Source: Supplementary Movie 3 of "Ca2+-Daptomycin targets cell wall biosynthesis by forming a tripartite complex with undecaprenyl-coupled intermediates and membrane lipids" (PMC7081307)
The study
The authors use Staphylococcus aureus cells, biochemical assays and artificial membranes to look for what daptomycin binds in bacteria.

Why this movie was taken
It is a binding test on cell-free lipid bilayers on glass. All bilayers are neutral PC lipid with 0.1 mol% PG (a negatively charged lipid) and 0.1 mol% of one cell wall precursor lipid: C55P (top row), C55PP (middle) or lipid II, labelled LII (bottom). Left panels: no other antibiotic. Right panels: first incubated for 5 min with an antibiotic known to bind that precursor (friulimicin, bacitracin or oritavancin), with the excess washed away. Daptomycin (1 µM unlabelled plus 50 nM with the fluorescent dye Bodipy FL) was then added with 1.25 mM calcium. White signal is labelled daptomycin, seen by TIRF, which lights only a thin layer at the glass. Recorded within minutes of adding daptomycin; 100 frames at 60 Hz, under 2 s. Each panel is about 32.5 µm wide; scale bar length not stated (about 5 µm from pixel size).

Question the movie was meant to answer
Does pre-incubation with a precursor-binding antibiotic affect daptomycin binding to the membrane, and does this depend on the precursor?

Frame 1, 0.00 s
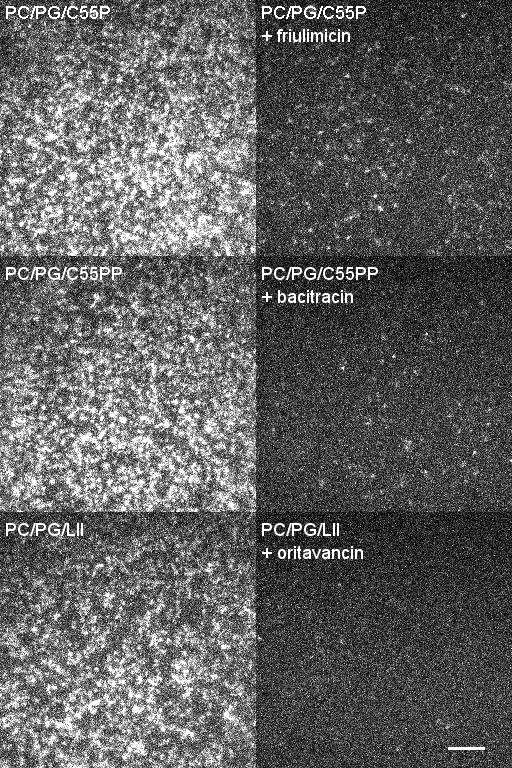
Daptomycin is a lipopeptide antibiotic that needs calcium: the ion offsets its negative charge and helps it engage anionic lipids such as PG, while its fatty tail inserts into the bilayer. Here it meets mostly neutral PC with sparse PG and one sparse precursor. In bacteria, C55P carries wall building blocks across the membrane as lipid II, and is regenerated from C55PP after the block is delivered. All three share the C55 tail and a phosphate-bearing head, so they could offer daptomycin a common site. The experiment tests this by occupying each head first with its own ligand.

Binding is already established at this first frame, so its onset is not seen. Without a competitor, daptomycin covers all three bilayers densely and unevenly; the shared brightness gradient is probably illumination. After pre-incubation, friulimicin leaves scattered daptomycin spots, bacitracin about half as many, and oritavancin only a handful. Bilayers with PG alone or a precursor alone, shown in the companion movie, also bind daptomycin only sparsely, so dense binding needs both lipids, and hiding the precursor would be enough to lose it. The competitors might also mask PG or alter the membrane. Only about 5% of the daptomycin is labelled, so spots need not be single molecules or complete clusters.

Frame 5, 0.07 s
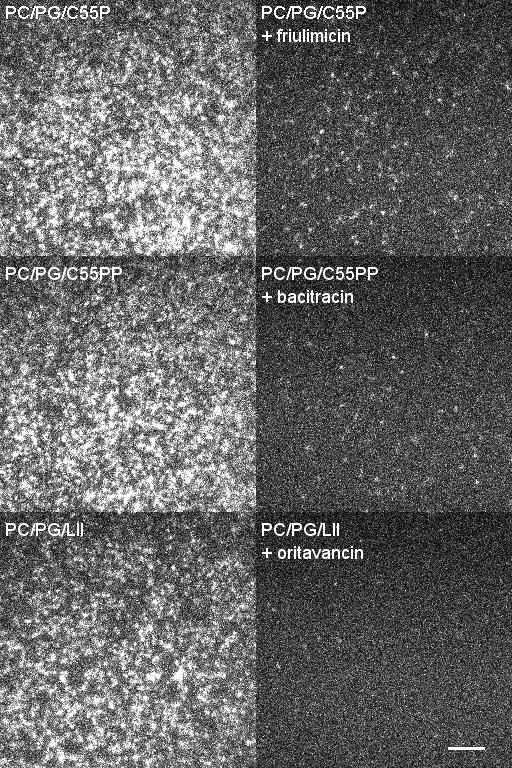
The bound daptomycin is at a steady level but is not fixed in place. Over four frame intervals, the three untreated bilayers stay densely covered with no clear gain or loss, while the fine pattern of bright patches rearranges almost from frame to frame. The pattern spreads sideways as it fades, at a rate of about 5 µm²/s, so a molecule would travel roughly 1.2 µm in 67 ms. Exchange with solution or photon noise could erase the pattern but would not spread it, so daptomycin is riding in a fluid bilayer, somewhat faster than the 2–3 µm²/s reported for a lipid dye in another supported membrane (PMC4704007). Its tail, alone or with a precursor, presumably anchors it.

The treated bilayers do not fill in. Some daptomycin spots shift or vanish after friulimicin or bacitracin, but three after bacitracin stay within about 0.2 µm, far too still for the mobile layer, perhaps held at membrane defects, on exposed glass or in slow complexes. Such spots need not be precursor-bound. Oritavancin-treated lipid II remains nearly bare, although its few spots last through several frames. The competition contrast is stable, though 67 ms is too short to exclude slow binding.

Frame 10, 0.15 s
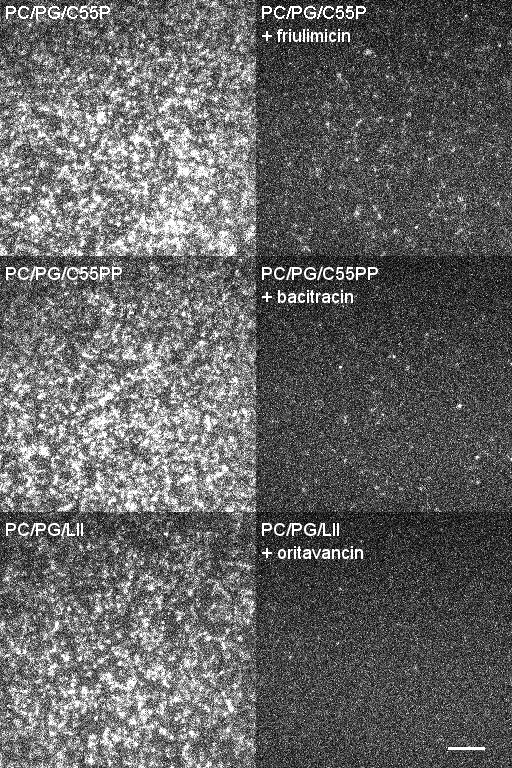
Daptomycin stays in the same binding state over these five frame intervals. On the untreated bilayers, the fine patches keep reshuffling without merging into larger domains or opening bare gaps. Daptomycin therefore shows no sign here of the large-scale clustering or lipid removal reported in other membrane work, although smaller oligomers would not be resolved. The densest areas look saturated, which could hide modest further binding.

The bacitracin-treated bilayer gives clearer evidence for two kinds of bound daptomycin. Three spots are still within about 0.2 µm of where they were 80 ms ago, whereas a molecule moving like the untreated layer, at about 5 µm²/s, would have wandered about 1.3 µm. These are probably held, or ride in something very slow, while other spots come and go, through diffusion, exchange or dye blinking.

On oritavancin-treated lipid II, one bright spot shows for about two frames and fades, possibly a brief contact with the membrane. Several fainter ones last through most of the interval, some nearly still and others shifting by half a micrometre or more, so the few daptomycin molecules that do bind there can stay. None accumulate.

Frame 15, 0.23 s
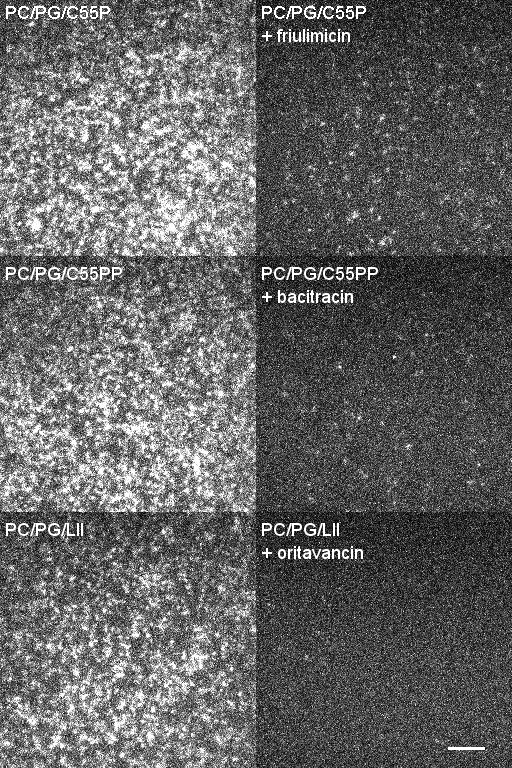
Daptomycin binding remains in the same state. The untreated bilayers stay densely covered, with patches that keep remixing and neither grow nor coarsen, and the pre-treated bilayers gain no lasting coverage. This fits a fluid layer of bound daptomycin, with no visible sign that it is displacing the competitors, though 80 ms is very short for that test.

The useful detail is again on bacitracin-treated C55PP. All three long-lived daptomycin spots are still there after another 80 ms, and none has moved by more than about 0.2 µm. Another lasts most of the interval, then fades from view by the end, so it may have unbound, moved off, blinked or bleached.

Spots after friulimicin are more numerous and mostly turn over, perhaps because some C55P is still free or friulimicin partly dissociated after washing. One spot there, however, stays exactly in place, as expected if it is stuck to glass or a defect. Oritavancin-treated lipid II carries only a few faint spots, but several can be followed through these frames, so its residual daptomycin is rare without being merely transient.

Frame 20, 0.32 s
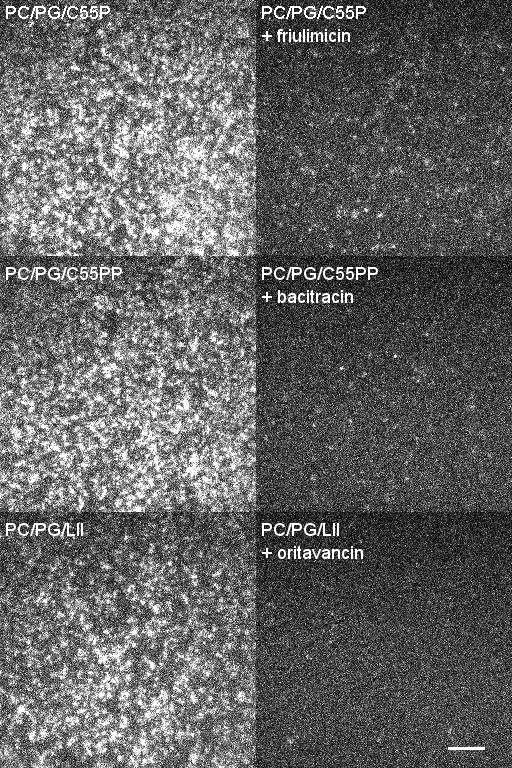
Daptomycin stays in the same bound state, with no net gain or loss on any bilayer. The three untreated membranes remain densely covered while their fine pattern reshuffles; small dim patches appear on C55PP and lipid II, but they are no larger than the frame-to-frame variation, so they are not evidence of daptomycin clearing or lipid removal.

On bacitracin-treated C55PP, the same three daptomycin spots persist. Two shift by about 0.1 and 0.4 µm, and the third does not move at all; it dims for a single frame and returns at the same point, which favours dye blinking or noise over release and rebinding. All three move far less than the roughly 1.3 µm expected in the mobile layer, so they outlast and outstay ordinary diffusing molecules.

After friulimicin most spots still turn over, but a broad patch about a micrometre across has kept daptomycin since the first frame, with a loose group of spots beside it, and a separate spot stays fixed. Some daptomycin is therefore probably held there too, although new arrivals at a favoured site would look similar. Oritavancin-treated lipid II keeps a few faint, partly persistent spots, with no accumulation.

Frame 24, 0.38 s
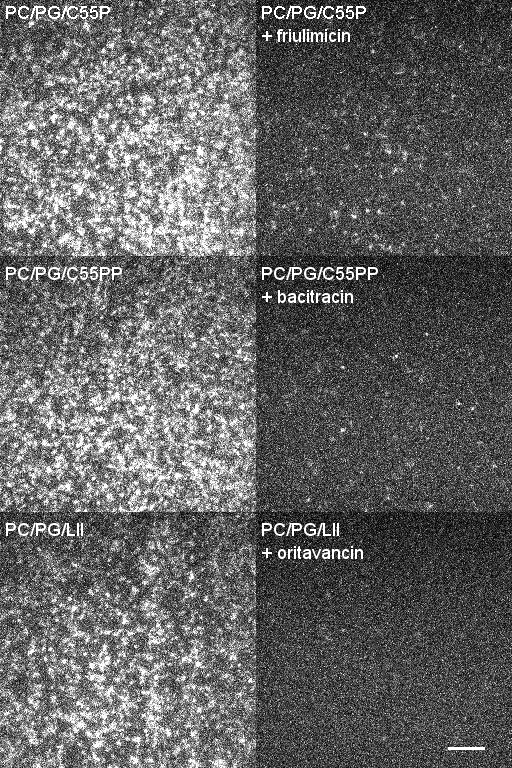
Daptomycin remains in its steady bound state, and the untreated bilayers still behave as dense, mobile layers. On C55PP, a dim patch that lasts two or three frames blends back into its surroundings by the end. Micrometre-sized patches in these layers fade with a half-time of about 45 ms, as mixing by lateral diffusion would cause, which argues against a stable hole or lipid loss there.

After bacitracin, the same three daptomycin spots stay within about 0.2 µm for another 67 ms; the motionless one dims for one frame and recovers in place, again as a blinking dye would. A few other spots are brighter in the final frame, but too briefly to show accumulation.

After friulimicin, the broad daptomycin patch persists and lines up with neighbouring spots as a short row. Only the broad patch stands clearly above chance crowding, so it is the better candidate for a trapping site. On oritavancin-treated lipid II, one faint spot fades while another brightens near the end, leaving the bilayer nearly bare; the block therefore holds over this interval.

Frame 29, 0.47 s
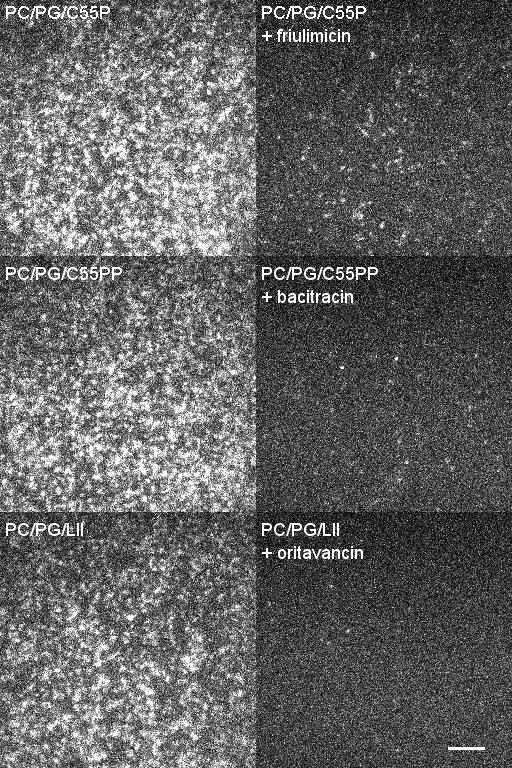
Daptomycin's binding state has not changed. The untreated bilayers keep their dense cover while the fine pattern remixes, with no lasting gaps or growing domains, as expected of a mobile layer of bound molecules.

On oritavancin-treated lipid II, a fairly bright daptomycin spot is followed through the whole interval and shifts by no more than roughly 0.5 µm, and a second appears midway. Fainter spots there have already lasted several tenths of a second, so the few daptomycin molecules that reach this bilayer can stay. They may have found a free lipid II, a PG-rich patch or a defect; single spots cannot distinguish these. Coverage remains almost nil, so the block is strong but not absolute.

After bacitracin, two long-lived spots remain within about 0.3 µm of their earlier positions, while the motionless third dims sharply in the last frames. It dimmed and recovered before, so this need not be release. After friulimicin, the row loosens into a changing group around the broad patch, which itself persists; its neighbours are probably mobile molecules passing by.

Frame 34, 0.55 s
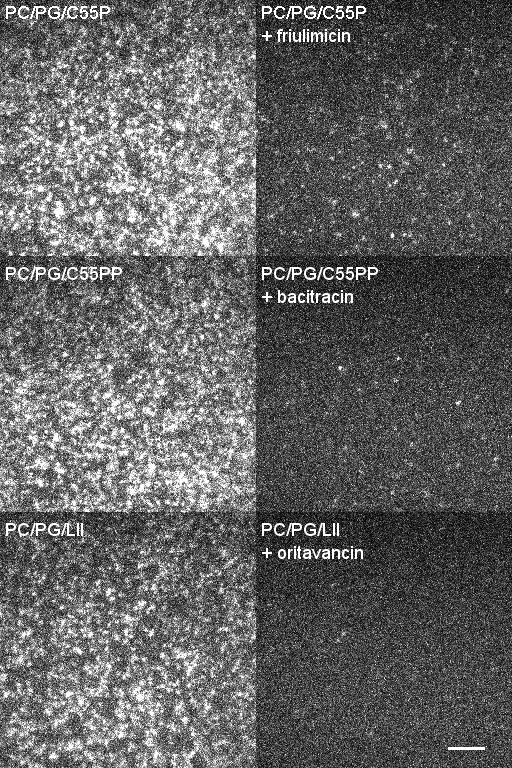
Daptomycin holds the same bound state on all six bilayers: the untreated layers stay dense and keep remixing, and the treated ones do not fill in.

Oritavancin-treated lipid II is the informative case, because the daptomycin spot seen earlier is still there after another 80 ms, having shifted by about half a micrometre. Over its visible life it moves at roughly 1–2 µm²/s, several times more slowly than daptomycin in the untreated layers, yet it is clearly mobile. This molecule or small group is therefore probably riding in the fluid bilayer, perhaps on an unblocked lipid II, on a lipid II slowed by oritavancin, or with PG. A second spot nearby hardly moves in these frames, as if briefly held.

On bacitracin-treated C55PP, two of the long-lived spots remain within about 0.3 µm, and the third, which had dimmed, is back at exactly the same point. Recovery in place favours a blinking dye on a held molecule over bleaching or departure. Another spot recurs in the last two frames. Daptomycin spots after friulimicin still turn over without net gain, around the persistent broad patch.

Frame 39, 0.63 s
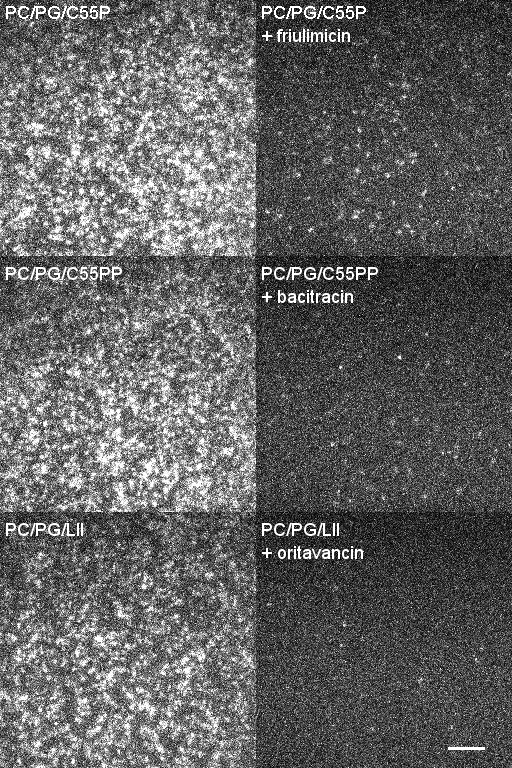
Daptomycin stays in the same bound state, with the untreated layers dense and remixing and no lasting filling-in of the treated bilayers.

On oritavancin-treated lipid II, the mobile daptomycin spot survives another 80 ms and has now shifted by roughly 1 µm. Daptomycin in the untreated layers would cover about 1.3 µm in that time, so over this interval it keeps nearly the same pace, which argues against attachment to glass or a fixed defect. Whether its partner is an unblocked lipid II or PG remains unknown. Several fainter spots show in the last frame, too briefly to count as accumulation.

The three long-lived daptomycin spots on bacitracin-treated C55PP behave differently, staying within about 0.2 µm of their earlier positions. The one that had dimmed is steady again and has not moved measurably since the start. One of the others has by now crept about 0.7 µm from its first position, in small steps, so it is slow but not fixed; a large or multiply anchored complex is possible. Another recurring spot there is lost. After friulimicin, spots keep turning over at similar density.

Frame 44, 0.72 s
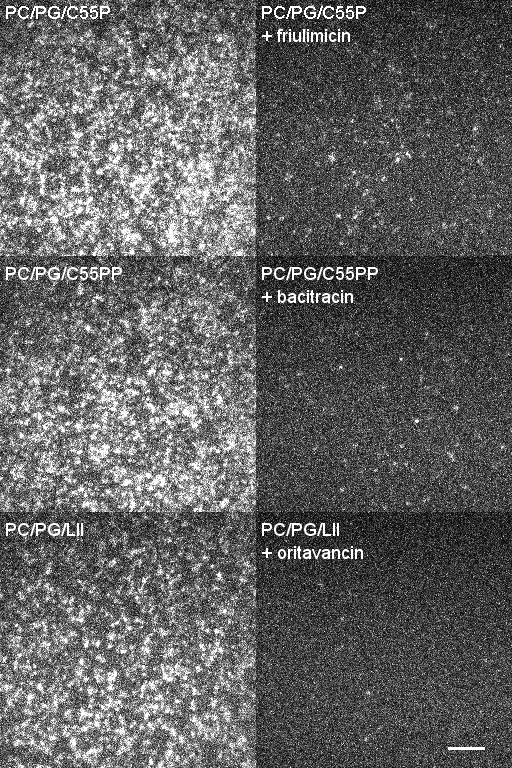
Daptomycin remains in the same bound state: the untreated layers stay dense and remix, and none of the treated bilayers fills in. A dim, ring-edged patch on untreated C55P shows only in the final frame, so it is not evidence of a hole or of lipid removal.

On oritavancin-treated lipid II, the long-lived daptomycin spot drifts another micrometre or so and is still bright at the end. Nothing accumulates.

After friulimicin, the broad patch still holds daptomycin, and other spots fall into a loose row around it. The patch, occupied since the start, is the better evidence for a favoured site, perhaps a small region with free C55P or a membrane defect; its neighbours could be chance alignments of mobile molecules.

On bacitracin-treated C55PP, all three long-lived spots remain. One is motionless, and another has wandered about a micrometre from where it began, so it is probably carried in the membrane by a slow complex and not stuck to glass. A bright new spot appears in the last frame, too recent to count as lasting binding.

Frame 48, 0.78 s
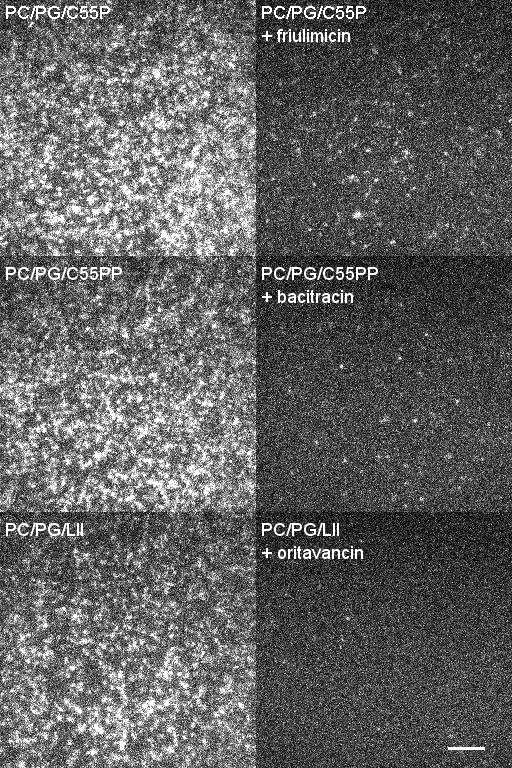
Daptomycin stays in the same bound state, but more slow or held molecules prove to be on the treated membranes. On bacitracin-treated C55PP, a bright spot, last note's newcomer, stays within about 0.2 µm for all 67 ms, much less than the roughly 1.2 µm expected in the mobile layer. It joins the three older ones, which are still there. It reached full brightness within a frame, so a molecule landed or its dye switched on.

After friulimicin, the long-occupied broad patch stays in place and ends clearly brighter. More daptomycin molecules may have arrived or a small cluster formed, though blinking could do the same. On oritavancin-treated lipid II, the mobile spot shifts by about 0.7 µm early, then hardly moves, as if caught; coverage remains almost nil.

The ring-edged patch on untreated C55P vanishes within one frame, confirming a fluctuation. A bright patch nearby outlasts it, but patches of this size take tens of milliseconds to disperse by diffusion, so no local binding site is needed to explain it.

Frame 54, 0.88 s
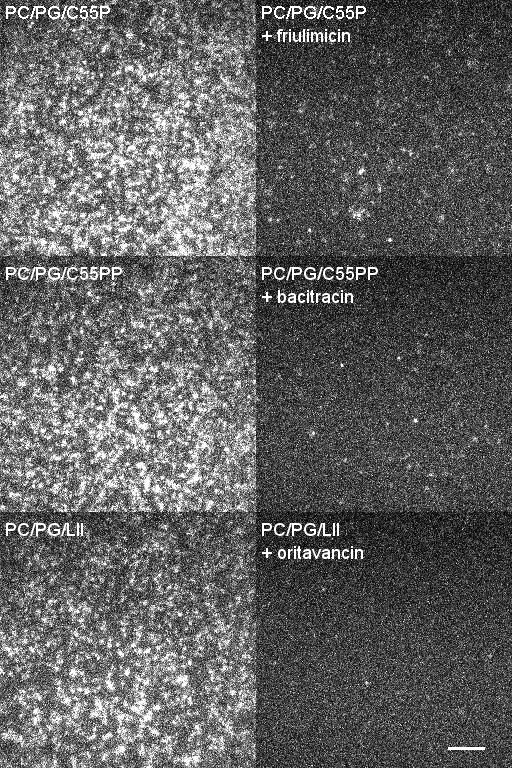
Daptomycin keeps the same bound state for another 100 ms. The untreated bilayers stay dense while their pattern remixes; since the start their signal above background has fallen slowly, by roughly a tenth, which is probably bleaching and not unbinding. On C55PP a bright patch builds up and disperses again, so it marks a chance gathering of mobile labelled molecules, and not a growing cluster.

Slow and held daptomycin is now better supported after pre-incubation. On bacitracin-treated C55PP, four spots end within about 0.2 µm of where they began, when daptomycin in the mobile layer would wander roughly 1.4 µm. After friulimicin, the broad patch persists throughout at one site, its edges changing, so its brightening was not a momentary flare. Several daptomycin molecules may share a defect or a pocket of free C55P, although one bright fluctuating source is possible. Its neighbours still turn over.

On oritavancin-treated lipid II, the spot that seemed caught stays put for several frames and is gone by the end; release and bleaching look alike. A brighter spot elsewhere gains strength only in the last two frames, leaving no net accumulation.

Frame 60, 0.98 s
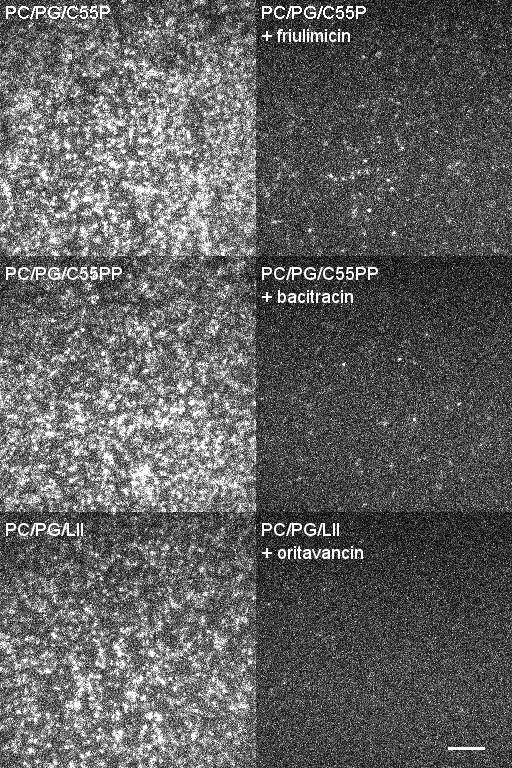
Daptomycin keeps the same bound state for another 100 ms: the untreated bilayers stay dense and remix, and no pre-treated bilayer fills in. On C55PP a compact bright patch is strongest in the final frame, but in so dense and mobile a layer chance gatherings of this kind are expected.

After friulimicin, the broad daptomycin patch now resolves into at least two smaller spots and dims. This favours several molecules sharing a small region over one flickering source, and shows that they were not locked into a tight cluster. Spots again line up nearby over the last few frames, which may be coincidence.

On bacitracin-treated C55PP, the four long-lived spots remain within about 0.2 µm: one does not move at all, and the others creep by small steps. A recurring fifth spot that had been dark returns in the final frame or two. On oritavancin-treated lipid II, the bright newcomer is still there at nearly the same position, though fainter, and another spot nearby drifts by about half a micrometre. These few molecules persist, but nothing accumulates.

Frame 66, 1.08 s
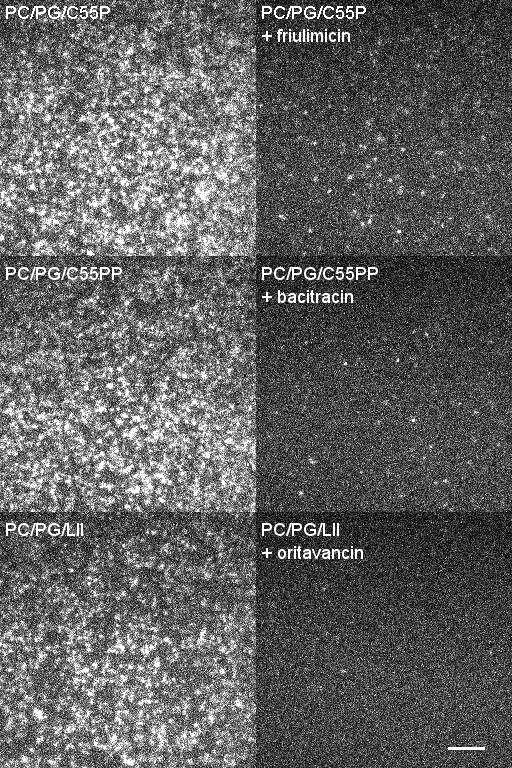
Daptomycin keeps the same bound state for another 100 ms: the untreated bilayers stay dense and remix, and none of the treated ones fills in. On C55PP, the bright patch of the last note loosens, brightens again in roughly the same area, and has largely dispersed by the end, so any local gathering is loose and reversible, not a growing aggregate.

On bacitracin-treated C55PP, all four long-lived daptomycin spots remain. Three move by no more than about 0.3 µm and the fourth not at all, apart from a one-frame dimming. One of them has now crept about 0.7 µm from where it stood at the start, so at least two of these molecules wander slowly in the membrane. Newcomers appear elsewhere in the last few frames, and other spots shift by a micrometre or more within a few frames, so immobile, slow and fast daptomycin coexist.

After friulimicin, the broad patch persists with changing members while the spots around it scatter, as expected of molecules exchanging at a favoured site. On oritavancin-treated lipid II, a faint spot recurs at nearly one position, perhaps a defect, but coverage stays almost nil.

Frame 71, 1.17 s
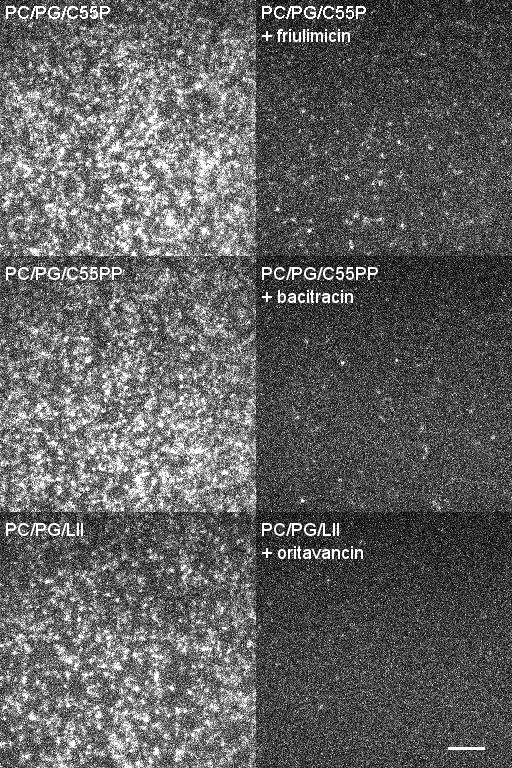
Daptomycin keeps the same bound state for another 80 ms, with dense, remixing layers on the untreated bilayers and no filling-in of the treated ones. On untreated C55P, a small dim patch recurs in nearly one place over the last few frames. It is no deeper or longer-lived than the layer's ordinary fluctuations, so it does not indicate a flaw or lipid removal.

The main event is on bacitracin-treated C55PP. The bright spot that arrived at about 0.72 s, and has hardly moved since, disappears within a frame or two after some 0.4 s at almost constant brightness. Such an abrupt end suggests one labelled daptomycin that bleached, switched off or left; nothing bright replaces it. Two older spots creep by 0.1–0.4 µm, the motionless one dims in the final frame as it has before, and a fainter newcomer stays in place.

On oritavancin-treated lipid II, a spot appears and shifts by about 1 µm before fading near the end, so it is mobile in the bilayer and distinct from the faint recurring spot. After friulimicin, the broad patch stays occupied while spots beside it line up briefly.

